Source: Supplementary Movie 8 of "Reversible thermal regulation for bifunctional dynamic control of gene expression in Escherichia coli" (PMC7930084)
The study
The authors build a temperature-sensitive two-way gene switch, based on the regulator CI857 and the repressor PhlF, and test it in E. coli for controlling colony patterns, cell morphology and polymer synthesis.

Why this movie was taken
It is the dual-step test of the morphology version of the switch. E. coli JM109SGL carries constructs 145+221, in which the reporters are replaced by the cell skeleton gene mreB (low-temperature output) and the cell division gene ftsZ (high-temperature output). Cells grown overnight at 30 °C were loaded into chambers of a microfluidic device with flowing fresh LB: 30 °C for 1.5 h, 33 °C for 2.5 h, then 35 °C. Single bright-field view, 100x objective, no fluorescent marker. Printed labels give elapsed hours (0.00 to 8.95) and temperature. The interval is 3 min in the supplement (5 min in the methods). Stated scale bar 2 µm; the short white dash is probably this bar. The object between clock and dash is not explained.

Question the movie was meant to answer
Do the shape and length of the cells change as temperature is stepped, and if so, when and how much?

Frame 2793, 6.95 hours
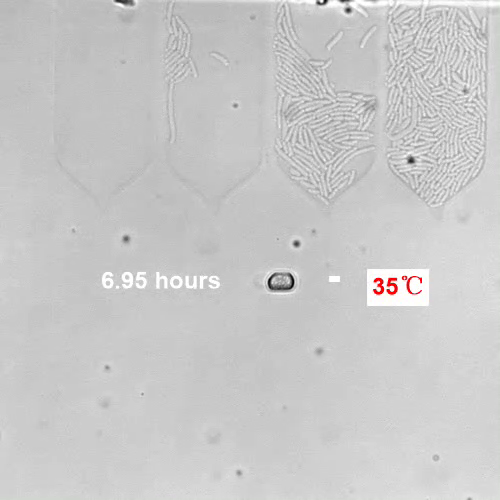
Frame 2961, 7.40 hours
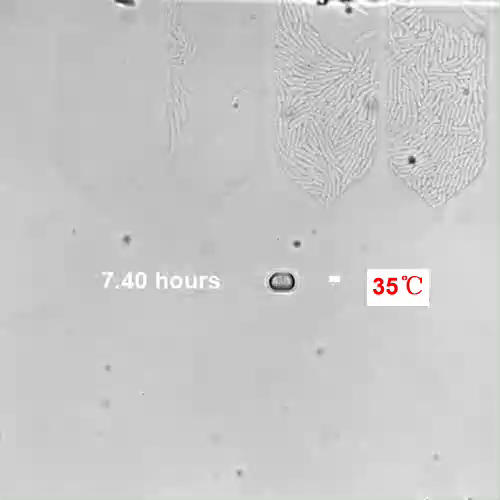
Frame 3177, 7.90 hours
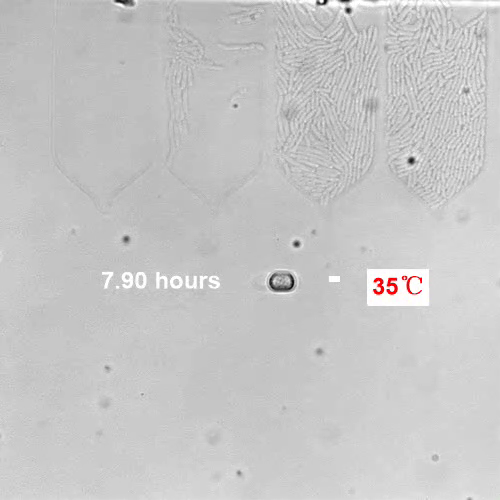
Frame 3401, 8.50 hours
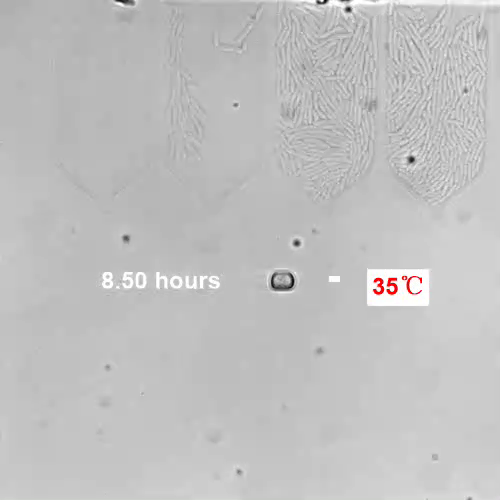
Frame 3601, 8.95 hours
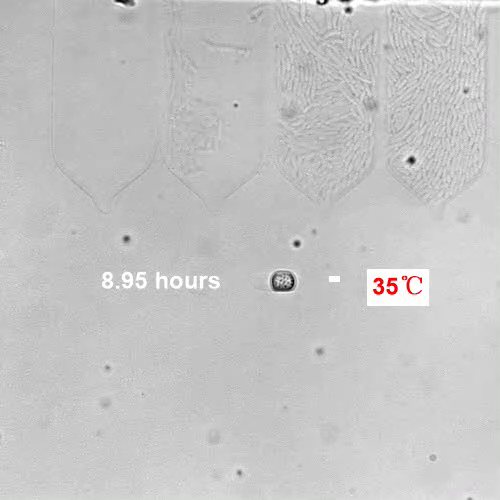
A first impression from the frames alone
A block of rods lies across the chamber, while the neighbouring chamber aligns toward its mouth. Seen: at 7.95-8.20 hours rods in the deep left part of the second chamber lie crosswise. By 8.75 hours they form a bowed transverse domain across much of the width, apparently a few micrometres nearer the mouth, with rods along the side wall running lengthwise. In the first chamber most rods run toward the mouth. This goes against a simple rule that growth toward an exit aligns rods with it. Inference: compression along the chamber may buckle a lengthwise array, or the transverse band formed when the colony bridged the chamber at 6.90 hours may leave a memory that is later renewed.

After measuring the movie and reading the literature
A wall-born crosswise patch of rods
In one of two filled closed-ended chambers, a patch of bacteria that first lay along one slanted back wall turned sideways, grew and moved towards the exit; the other three slanted walls did not produce such a patch.

What could not be shown comes first. The domain is a single event: 1 of 2 filled chambers and 1 of 4 funnel walls. Measured flow does not explain why it turned. No simulation or cell lineage was made.

The observation itself holds. In the second chamber, crosswise rods in the deep left region grow into a bowed domain covering about 65% of the width at 8.74 h, with lengthwise rods along the right wall. Its centroid moved about 23 px, near 4 µm, towards the mouth from 8.20 to 8.74 h.

Its origin can be followed. At 6.91 h rods lie along the left sloping wall at 42-45 degrees. The patch then turns through 26, 15 and 5 to 0 degrees. Points placed in it at 7.40 h and moved with the measured flow are still 98% inside the domain at 8.20 h and 80% at 8.74 h, where chance would give 22-35%. The domain is therefore mostly the same material. Two results go against pure transport: points seeded at 7.05 h are only 48-58% inside late on, and the real front runs 14-23 px ahead of prediction. Rods may be joining at the front, or the flow is read too low.

Both causes offered by the first reader fare poorly as origins. The patch did not begin as a lengthwise array, although buckling may assist its later turning. The band that bridged the chamber at 6.90 h moved to the mouth separately.

My own first mechanism also fails as stated. Rods here are not simply sheltered from stretching: the patch stretches sideways at about 0.7 per hour, which may only reflect rods growing along their length. Predicted turning was -8 and -3 degrees per hour, against -20 and -35 observed. The other three walls ended nearer lengthwise.

The neighbouring chamber, filled about 1.5 h earlier, had crosswise patches that faded: deep fraction 0.55 after filling, about 0.1 after 2 h. Age may explain part of the contrast. At matched age of 1.5-1.9 h the second chamber stands at 0.5 against 0.15-0.28, so age alone does not account for it in this pair.

Movies 6 and 7 contain filaments and are not a fair repeat. The source paper's text, Fig. 4 and supplements, as far as read, concern cell length. The nearest paper opened describes a persistent misaligned corner at the quasi-closed end of an E. coli slit. What is left as new is one patch that turned and travelled, cause unknown.

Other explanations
1. Buckling of a lengthwise array (about 10% as origin). For: expected near closed ends in published work; rotation exceeds what flow predicts, so a mechanical instability may help turn or bow the patch. Against as origin: the precursor was an ordered 45 deg wall layer, not a lengthwise array.
2. Memory of the 6.90 h bridge band (below 5%). That band lies at y 112-116 at 6.9-7.1 h and reaches y 58-64 by 7.5-7.9 h, while the wall patch coexists at y 170-184. Against my reading: a check advection kept some bridge points inside to 8.95 h, but that flow was biased low.
3. General effect of funnel geometry: disfavoured. Second chamber right wall went from about -50 to -88 deg (lengthwise) by 7.85 h; first chamber right wall began near crosswise (-2 to -5 deg, 5.3-5.8 h) and turned to about -70; first chamber left wall, beside a dust speck, reached 60-78 deg.
4. Age alone explains the contrast between chambers (about 35%). Chamber 1 filled about 1.5 h earlier; its deep crosswise fraction was 0.55, then 0.28-0.48, then about 0.1 after 2 h. Against: at matched age 1.5-1.9 h chamber 2 is still at 0.5, against 0.15-0.28, and rising while chamber 1 falls. Chamber 2 ends at age 1.9 h, n=1 each. Seeding history or chance remains.
5. Imaging artefact: excluded; rods are resolved in ordinary frames.

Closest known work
PMC5493932 (Sheats 2017, passages opened) is nearest: E. coli in a slit, a corner region at the quasi-closed end stays poorly aligned for an hour, attributed to competing walls, few density fluctuations and closed-end buckling (Boyer). Same: misaligned corner patch beside aligned bulk. New here, once only: the patch turns from a slanted wall to crosswise and travels outward.
PMC9653230 (Isensee 2022, passages opened): simulated rods align with openings with intermittent buckling breakdown; no blind funnel.
PMC8963879 (eLife 2022, passages opened): velocity profile and orientation in inward-growing colonies; different geometry.
PMC6180060 (abstract only): growth-made microdomains and defects.
PMC3767764 (Boyer 2011) and PMC2043051: tried, not available.

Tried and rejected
Funnel geometry as a general nursery: rejected, 1 of 4 walls. Shielding from stretching as the cause: not supported, sideways stretch about 0.7/h in the patch. Whole-funnel swirl: vorticity in the left patch 12 (se 8) and 3 (se 7) deg/h before 8.2 h, wrong sign; -26 (se 8) only later, when observed turning (-131 deg/h) in the fixed box largely reflects the patch leaving it. Flow-predicted turning disagreed with observation in most windows of all four walls, including sign, so the flow-gradient test is weak; it had no rotation positive control. First PIV was biased by static background, and cos2 at its advected points fell to -0.13 by 8.80 h; repeated with background removed (shift -3.3, 0.6 read as -3.27, 0.70). First mask ran below the tip; replaced in a check.

